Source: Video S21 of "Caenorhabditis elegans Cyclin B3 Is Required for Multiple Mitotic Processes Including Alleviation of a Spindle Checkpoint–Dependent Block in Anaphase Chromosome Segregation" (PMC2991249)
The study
The authors feed worms bacteria expressing double-stranded RNA to deplete chosen proteins, among them CYB-3, then film fertilised oocytes and one-cell embryos to test what each protein does in cell division.

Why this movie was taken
It is the control for the films of the motor protein dynein. The one-cell embryo comes from a hermaphrodite of strain OD203 fed control RNAi bacteria (empty vector L4440). Green is GFP::DHC-1, the dynein heavy chain; red is mCherry::histone H2B, which marks chromosomes. This is a single panel with both channels merged; Video S20 is the companion GFP::DHC-1 film. Embryos were cut from the mother, mounted on agarose pads and imaged by spinning disk confocal with 1 µm z-sections. The methods give 30 s between images; playback is 2.5 frames per second. No clock or scale bar is visible in the two frames seen, and orientation is not stated.

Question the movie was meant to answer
Where is dynein relative to the chromosomes in a control one-cell embryo, and does its distribution change over time?

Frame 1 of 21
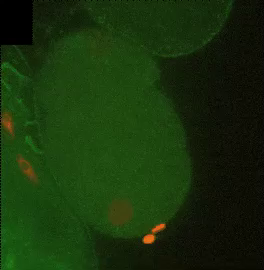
This is a one-cell *C. elegans* embryo soon after meiosis, in which egg and sperm genomes still occupy separate pronuclei. Dynein, reported by GFP::DHC-1, is a minus-end-directed microtubule motor. Other work shows that it helps draw the pronuclei together, separates and positions centrosomes, acts at kinetochores and pulls on the spindle from the cortex. This control, with normal CYB-3, asks when dynein concentrates at chromosomes or other mitotic structures as the zygote enters its first division.

For now the zygote is in interphase or early prophase. The maternal pronucleus lies near the polar bodies, whose compact chromatin gives intense mCherry::H2B signal; they usually mark the future anterior. Its own histone signal is dim and even, so its chromatin is still decondensed. Dynein signal is only slightly lower inside it than around it, by about a tenth at most; an intact envelope should keep the motor out, so out-of-focus cytoplasm probably fills in much of the difference. A fainter histone patch at the opposite end is probably the sperm pronucleus, out of focus, so the two have yet to meet. Dynein is spread through the cytoplasm, with no clear enrichment at the maternal pronucleus. The indentation in the cell's side may be a pseudocleavage furrow, although the adjoining embryo could also deform it. The elongated nuclei alongside probably belong to maternal somatic tissue.

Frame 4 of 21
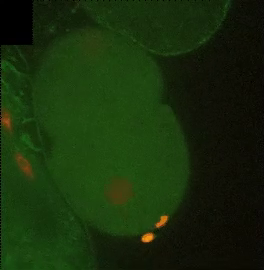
The zygote is polarising while its maternal pronucleus begins to migrate. The pronucleus leaves the polar-body end and heads toward the presumed sperm pronucleus, which is still near the opposite pole. It moves slowly at first, with the largest step in the last interval. Other work shows that dynein carries the maternal pronucleus along sperm-aster microtubules toward their minus ends, so faster movement probably reflects growing engagement with that aster. Cytoplasmic flow may drive the early drift.

The side indentation shifts toward the polar-body end, away from the adjoining embryo, and an indentation now shows on the opposite flank. Both support a pseudocleavage furrow over passive deformation, probably at the edge of an actomyosin cortex retracting anteriorly.

Histone signal in the maternal pronucleus becomes slightly uneven, perhaps early condensation. Dynein stays diffuse and largely outside it, with no clear envelope enrichment, although the few motors needed for transport could go undetected against the cytoplasmic pool.

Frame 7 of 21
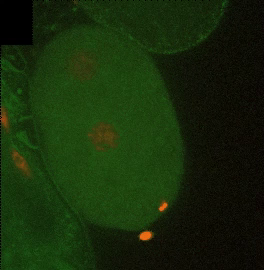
The zygote enters the fast phase of pronuclear migration. The maternal pronucleus comes almost to the cell's middle, each step roughly doubling the last, and the gap to the sperm pronucleus halves, though they have not met. If the embryo is about 50 µm long, the last step is roughly 8 µm in 30 s. This acceleration supports dynein-driven transport along sperm-aster microtubules. The sperm pronucleus moves inward more slowly, probably as its growing asters separate it from the posterior cortex; its clearer histone signal may partly reflect a focus change.

The pseudocleavage furrow persists briefly, then relaxes, leaving a smooth oval. This confirms a transient actomyosin contraction and suggests polarity establishment is ending.

Maternal mCherry::H2B becomes clumped and the sperm chromatin mottled, so both genomes are probably condensing in prophase. Dynein is now clearly dimmer inside the maternal pronucleus, and in the last two frames a faint rim, about 4% above the nearby cytoplasm, surrounds it. This is probably motor held on the nuclear envelope while it moves, the place where dynein is expected to carry load in this migration (PMC5818066). Dynein shows no enrichment on the condensing chromatin.

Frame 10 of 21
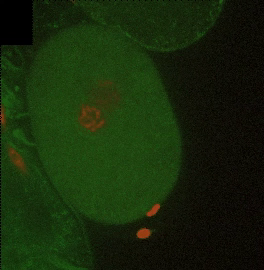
The two pronuclei meet in the posterior half and then begin centring and rotating as a pair. The maternal pronucleus makes its final rapid approach first and the two then touch, confirming the earlier sperm-pronucleus identification. Once joined, they move back toward the cell centre more slowly. The line between them swings from nearly along the cell's long axis to clearly oblique.

In other studies of this zygote, centrosomes sit at the junction of the pronuclei, and dynein pulling on astral microtubules, from the cytoplasm and cortex, centres the complex and turns the centrosome axis onto the long axis. The tilt fits the start of that rotation, though the centrosomes are not resolved here.

Maternal mCherry::H2B resolves into distinct threads, so prophase condensation is well advanced; the dimmer sperm chromatin is probably out of focus. Dynein stays dimmer inside both pronuclei than in the cytoplasm, so their envelopes still hold it back from the condensing chromosomes. The faint rim seen during fast migration can no longer be separated from the cytoplasm, so the pool centring and turning the pair is probably too small to detect.

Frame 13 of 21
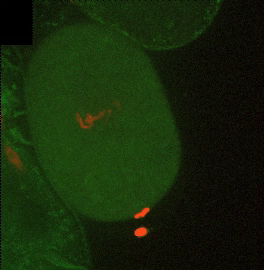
The zygote completes most of its rotation and moves from prophase into prometaphase. The paired pronuclei settle near the cell centre as the line between them swings from oblique to nearly transverse. If the centrosomes flank their junction, the future spindle axis now lies close to the long axis, supporting the rotation inferred earlier.

Both genomes first sharpen into threads, then compact into two separate clusters. In the last interval, the clusters lose their rounded pronuclear outlines and come together as a ragged band across the cell. In the same 30 s, dynein's exclusion from the nuclear area collapses: its signal there rises from about 83% to about 96% of the surrounding cytoplasm. The nuclear envelopes have therefore very probably become leaky enough to admit the motor, letting microtubules reach and begin congressing the chromosomes. The band is still bent and uneven, so this is not yet a tidy metaphase plate.

Dynein has entered the space around the chromosomes but is not yet concentrated on them, on poles or at the cortex. In other work on this zygote, dynein likewise enters at envelope breakdown and accumulates afterwards through spindle microtubules and kinetochores (PMC9273622), so the mitotic apparatus has probably only begun to recruit it.

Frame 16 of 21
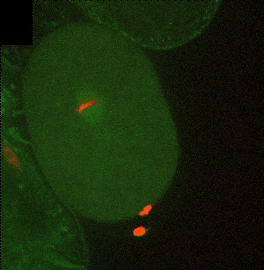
The zygote completes chromosome congression and builds a metaphase spindle, and dynein now visibly concentrates there for the first time. Chromosomes gather from the ragged band, with a few still lying off it, into a loose plate and then a thin, compact one. This mixed plate lies across the long axis, so sister chromatids are probably becoming attached to opposite poles along that axis, as the earlier rotation predicted.

GFP::DHC-1 first exceeds the cytoplasm while chromosomes are still congressing, by about 12% one frame after its nuclear exclusion ended. It then climbs to about 30% and nearly 40% above as the plate tightens. The rounded zone covers both sides of the plate and dips at the plate itself. Its polar-body side is somewhat brighter, but the cytoplasm is also brighter toward that end, so little of this need be real. Dynein is probably loading onto spindle microtubules, where it helps focus poles: in other zygotes treated to remove microtubules, it does not fill the spindle region and accumulates only at chromosomes (PMC9273622). A kinetochore pool cannot be resolved here, and the cortex still shows no clear enrichment.

The plate also shifts about 3 µm toward the presumed posterior. In other studies, stronger posterior cortical pulling by dynein displaces the spindle this way.

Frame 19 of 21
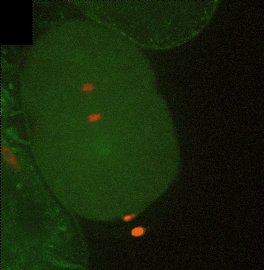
The zygote passes from metaphase through anaphase and begins cytokinesis. The single plate splits into two parallel histone H2B sets, so cohesin holding the sister chromatids has probably been cut and the spindle is pulling them apart. Assuming a 50 µm embryo, the sets are about 4 µm apart at first, then roughly 6 and 7.5 µm, so separation is slowing.

Dynein follows the whole lengthening spindle before it concentrates at a pole. When the chromatids first part, it forms a narrow streak along the axis, about 30% above the cytoplasm both on the poleward sides and in the gap between the sets. Over the next minute the gap fades almost to background, while on the polar-body side dynein becomes a compact patch ahead of the chromosomes. This is probably the anterior centrosome and aster. A fainter patch marks the posterior pole, then nearly disappears, perhaps because that pole is out of focus. The chromatids themselves show no separate coat.

The chromosome axis also tilts back and forth, by about 20°, consistent with spindle rocking, which other work attributes to cortical dynein pulling. A new indentation in the flank beside the separating chromosomes is probably the cytokinetic furrow. As it appears, the inner polar body starts to slide across the anterior surface, about 4 µm in one interval, probably carried by the flowing cortex.

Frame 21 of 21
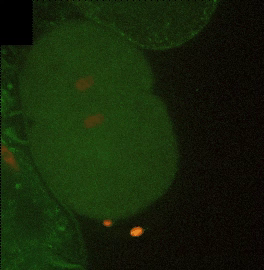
The zygote enters telophase and its cytokinetic furrow deepens, but the movie ends before it divides. The two histone H2B sets broaden and dim while the polar bodies stay bright, so bleaching alone is unlikely and the daughter genomes are probably decondensing. They still move apart, to roughly 9 µm if the embryo is 50 µm long. Dynein is not yet clearly excluded from either set, so re-formed, sealed nuclear envelopes are not shown.

The actomyosin furrow advances into the free flank between the chromatin sets but is still only about 2 µm deep, with a notch opposite. The line joining the two indentations crosses the long axis on the posterior side of mid-cell, supporting the predicted larger anterior daughter. The inner polar body slides on along the anterior surface, away from the free flank, while the outer stays nearly put, probably because the moving cortex carries the inner one.

Anterior pole dynein first lengthens along the spindle axis, then fades almost into the cytoplasm. The stretch may show the aster being drawn toward the anterior or dynein on microtubules running between pole and chromosomes. The fading probably reflects loss of dynein from a disassembling centrosome and aster, though defocus could contribute. In this control, visible enrichment at the mitotic apparatus is therefore transient, from prometaphase to telophase, and never resolvably coats the chromosomes.

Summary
The zygote unites two parental genomes, aligns them on one spindle and begins an unequal division. At 30 s per frame, it starts with separated pronuclei, diffuse dynein and a transient pseudocleavage furrow, indicating a contractile, polarising cortex. The maternal pronucleus leaves the polar-body end and accelerates, reaching about mid-cell by 3 min with a faint dynein rim, as expected if dynein hauls it along sperm-aster microtubules. The pronuclei have met by about 4 min, then move centrally and rotate while their chromatin condenses. Around 6 min dynein stops being excluded from the nuclear area and the genomes merge into a ragged band, so the envelopes have very probably opened. Dynein rises above the cytoplasm around the congressing chromosomes at 6.5 min and is strong by 7 to 7.5 min, as they form a plate. Chromatids have separated by 8 min, with dynein along the whole spindle and between the sets; by 9 min it mainly marks the presumed anterior pole. By 10 min the chromatin is probably decondensing, dynein enrichment has largely faded, and a shallow off-centre furrow cuts in, promising a larger anterior daughter. Dynein's force generation is inferred from other work; this movie shows its location and the movements.

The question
The movie answers it in large part. Dynein's distribution clearly changes. It is cytoplasmic in frame 1, dimmer inside the pronuclei through frame 12, and faintly raised around the maternal pronucleus during its fast migration (frames 6 and 7). It enters the chromosome area at frame 13, when envelopes probably break down, then accumulates on the forming spindle (frames 14 to 16), which fits microtubule-dependent loading in other zygotes (PMC9273622). It spans the early anaphase spindle, including the gap between chromatids (frame 17), condenses into a presumed anterior pole patch (frames 18 to 20), and is nearly diffuse by frame 21. It surrounds the chromosomes without visibly coating them. Kinetochore and cortical pools remain unresolved, because a bright cytoplasmic pool, limited resolution and 30 s sampling could hide weak or brief recruitment.

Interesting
1. Pole dynein looks much stronger on the anterior side in anaphase (frames 18 and 19), whereas the two sides of the metaphase spindle differ little beyond the cytoplasm's own gradient. The anterior pole could hold more dynein, or the posterior pole could lie out of focus. Another embryo of this strain, after *mdf-1* RNAi, shows dynein at both poles, which favours focus. I have low confidence in a real asymmetry. Measuring full z-stacks with a centrosome marker, in control and *par* mutant embryos, would test it.

2. The cytokinetic furrow is plain on the free flank (frame 21), with only a notch beside the maternal tissue. Other work finds that this zygote normally furrows unilaterally, one side leading under anillin's control (PMC12013513), but contact with neighbouring tissue may also restrain or hide the other flank. Imaging myosin and anillin end-on, in isolated and crowded embryos, would separate these.

3. The inner polar body moves along the flank and back, then about 10 µm across the anterior surface as the furrow forms, while the outer one stays nearly fixed (frames 1, 6, 13 and 18 to 21). It probably rides on the zygote's surface. In other work, compressed embryos develop rotational cortical flow during cytokinesis (PMC6803361), so the last move may report such rotation. I am confident of the movement, less so of the cause. Tracking it with cortical myosin and surface landmarks, in compressed and uncompressed embryos, would test this.

